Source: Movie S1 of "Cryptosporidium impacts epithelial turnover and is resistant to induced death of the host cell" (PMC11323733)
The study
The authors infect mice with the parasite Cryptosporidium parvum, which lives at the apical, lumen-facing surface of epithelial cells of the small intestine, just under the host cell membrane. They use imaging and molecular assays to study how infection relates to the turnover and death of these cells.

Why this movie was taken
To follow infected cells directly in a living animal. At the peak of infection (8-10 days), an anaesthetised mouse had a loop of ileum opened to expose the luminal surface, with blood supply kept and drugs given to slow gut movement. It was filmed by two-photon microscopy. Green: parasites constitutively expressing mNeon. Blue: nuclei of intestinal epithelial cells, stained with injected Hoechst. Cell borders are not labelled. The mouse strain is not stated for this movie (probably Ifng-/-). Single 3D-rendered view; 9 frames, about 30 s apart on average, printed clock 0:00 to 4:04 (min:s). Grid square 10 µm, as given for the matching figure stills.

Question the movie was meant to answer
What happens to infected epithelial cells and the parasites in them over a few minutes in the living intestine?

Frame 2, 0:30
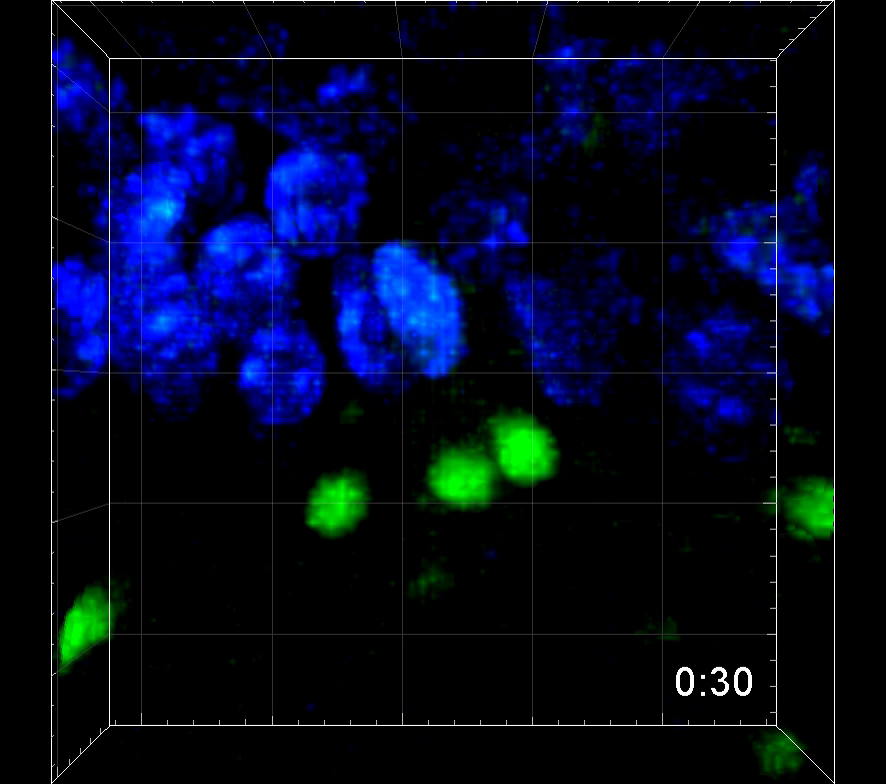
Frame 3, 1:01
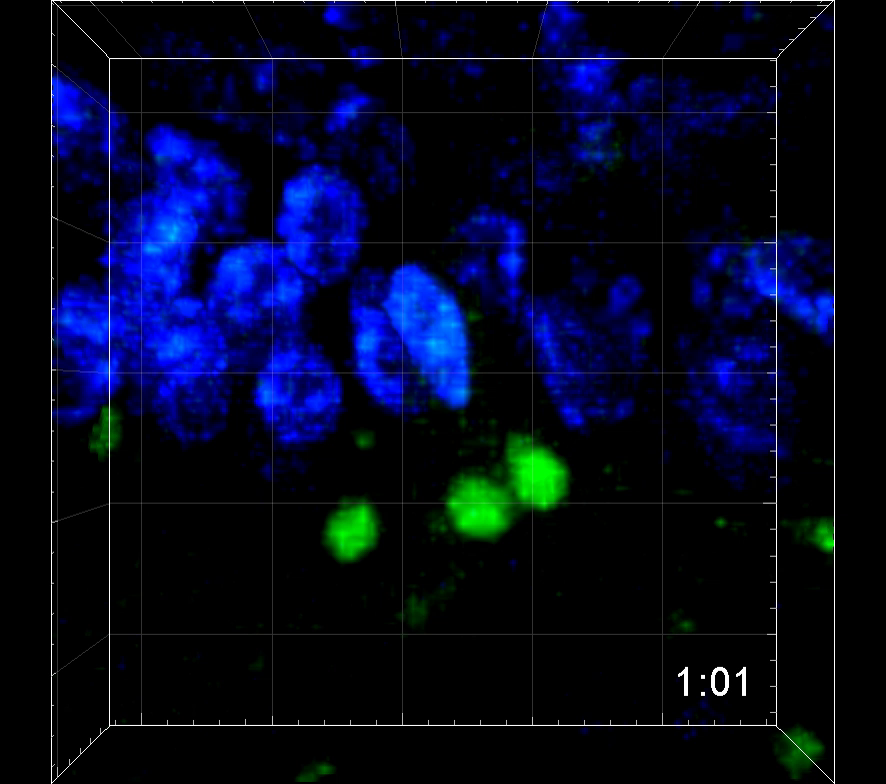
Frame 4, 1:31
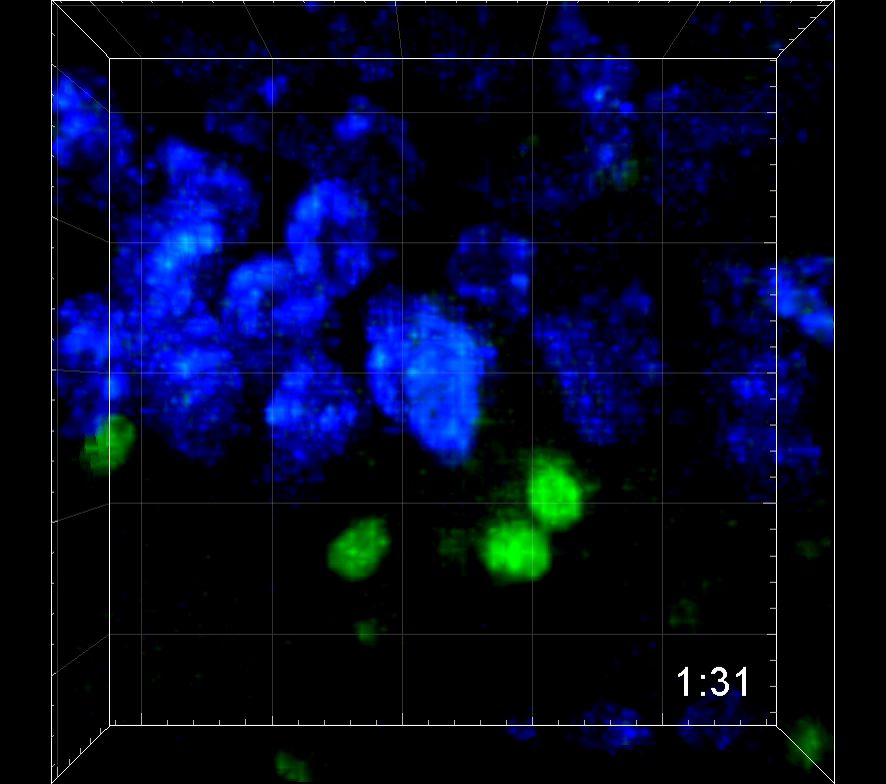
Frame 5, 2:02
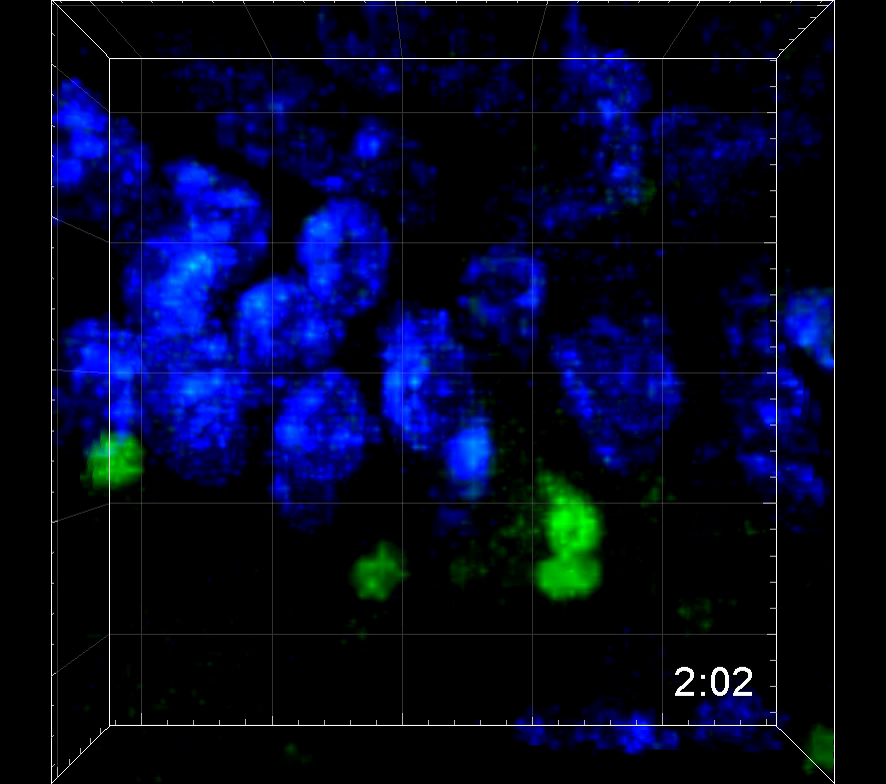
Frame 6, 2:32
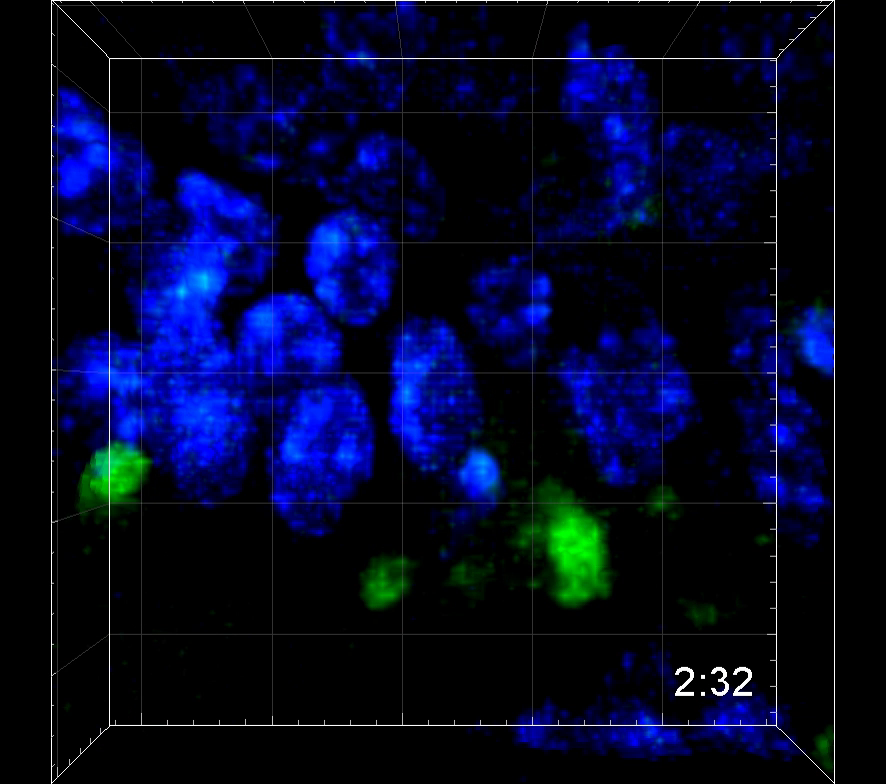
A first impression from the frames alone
A full-sized enterocyte nucleus loses most of its stained area within one 30 s interval. Seen: a nucleus over 10 µm long at 1:31 is a remnant of about 5 by 3.5 µm at 2:02 and never recovers, while the nuclei around it stay full-sized. The dimmer neighbour it overlapped is found at its drift-predicted position, so the two were not confused. Knowledge: nuclear condensation in ordinary enterocyte apoptosis is usually described over minutes, and pure condensation should raise Hoechst brightness. Inference: there is little brightening, so a fast lytic collapse, DNA loss or abrupt exit from the volume is as plausible as pyknosis. This is the main event of the movie, and it occurs in a cell near parasites.

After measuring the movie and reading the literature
Infected gut cell's nucleus slips from view
In one cell in one movie of a living mouse gut, most of the stained nucleus of a parasite-infected cell disappears from the thin imaged slab within 30 seconds; the source paper already shows this same event as the cell being pushed out of the lining, and the movie cannot show whether the nucleus left the slab or shrank.

What cannot be tested comes first: one event, one movie, no raw stack, no border label and no dye. The cause of the loss is therefore inferred.

The observation holds. A strongly Hoechst-stained nucleus, about 10 µm long, is present until 1:31; at 2:02 only a small bright piece remains at its lumen-facing end. Its bright area drops from about 28 µm2 (frame 3) to about 5 µm2 (frame 5). In a strip that mostly avoids its dimmer neighbour, stained area falls 54% in one interval; none of six neighbouring windows falls as much in any interval at that threshold, although one dim nucleus reaches 47%, and at a higher threshold one very small one exceeds the target. The neighbour is where it should be and total signal is not reduced, so this is not mistaken identity or a global drop. Two parts of the first description need narrowing: neighbours do change in section, and the target goes on declining after the step.

The meaning is probably ordinary. Before the loss, the lower edge of the nucleus moved about 3 µm toward the lumen relative to its neighbours, most of it in the last interval, and one parasite of the touching pair moved while its partner hardly did. That fits a cell being expelled. The remnant is no brighter than the nucleus was, which does not favour condensation. The rendered slab is only about 10.7 µm deep, so an expelled nucleus could leave it quickly.

One control went against this reading. The lower edge of another nucleus jumped 33 px, about 2.5 µm, in one interval as material entered the slab. Edge movement alone therefore does not prove active movement, and a tilted nucleus crossing the slab face could look similar. I put extrusion with exit from the slab at about 70%, shrinkage at 15%, passive drift at 10% and lytic collapse at 5%.

The source paper already presents the event. Figure 5A uses these two time points, with arrows on this nucleus and on one parasite. The text calls it extrusion with 'disappearing from view in 3 min', and the Movie S1 legend agrees. Shedding of single villus nuclei in live mice is established in the review I opened, at about 2.5 min intervals. What is left is a measurement of one step and a small remnant that outlasts the stated 3 min. Whether other infected cells behave this way is unknown.

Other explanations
All for 1 of 1 event.
1. True nuclear shrinkage or fragmentation, alone or during extrusion, ~15%. For: compact remnant; gradual further decline. Against: no brightening, although display mapping and depth could hide it. Untested: summed raw Hoechst.
2. Passive tissue drift through the slab, no cell event, ~10%. For: lone parasite fades, C grows, C's edge jumps 33 px. Against: at >150 none of 6 neighbouring windows falls as much in one step, and one parasite moves relative to its partner.
3. Lytic collapse or DNA loss, ~5%. For: displayed signal falls. Against: no evident Hoechst cloud. Untested: permeability dye.
4. Mistaken identity or global intensity drop: rejected. The dim neighbour is found in place and total signal is not reduced.

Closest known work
- PMC11323733 (source, opened): nearest. Same cell, same frames, read as extrusion. Left over: only a measurement of the step and the note that a remnant persists.
- PMC4441880 (opened, passages): review with in vivo confocal images of single villus nuclei being shed at ~2.5 min intervals in anaesthetised mice. Same kind of event; differs in physiological rather than infected setting and coarser timing.
- PMC7812745 (opened, passages): enterocyte NLRP6 inflammasome restricts Cryptosporidium; pyroptosis is discussed as background. The passages found contain no live imaging of nuclei or extrusion.
- PMC8075861 (search listing only): expulsion of Salmonella-infected enterocytes.

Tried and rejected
- Template tracks of D and E jump at frames 4-5; not used. Drift came from B and F, and the target's edges were rechecked with A+B+F, B alone and F alone.
- Edge control on A, B and F hit the window limits and E was not resolved; only C and D were usable, and C went against specificity.
- The earlier ~4 µm tip shift used one threshold; at lower thresholds it is ~3 µm, so the claim was reduced.
- Absolute volume or DNA content: not recoverable from one rendering.
- Remnant decline rate: threshold-dependent, not claimed.

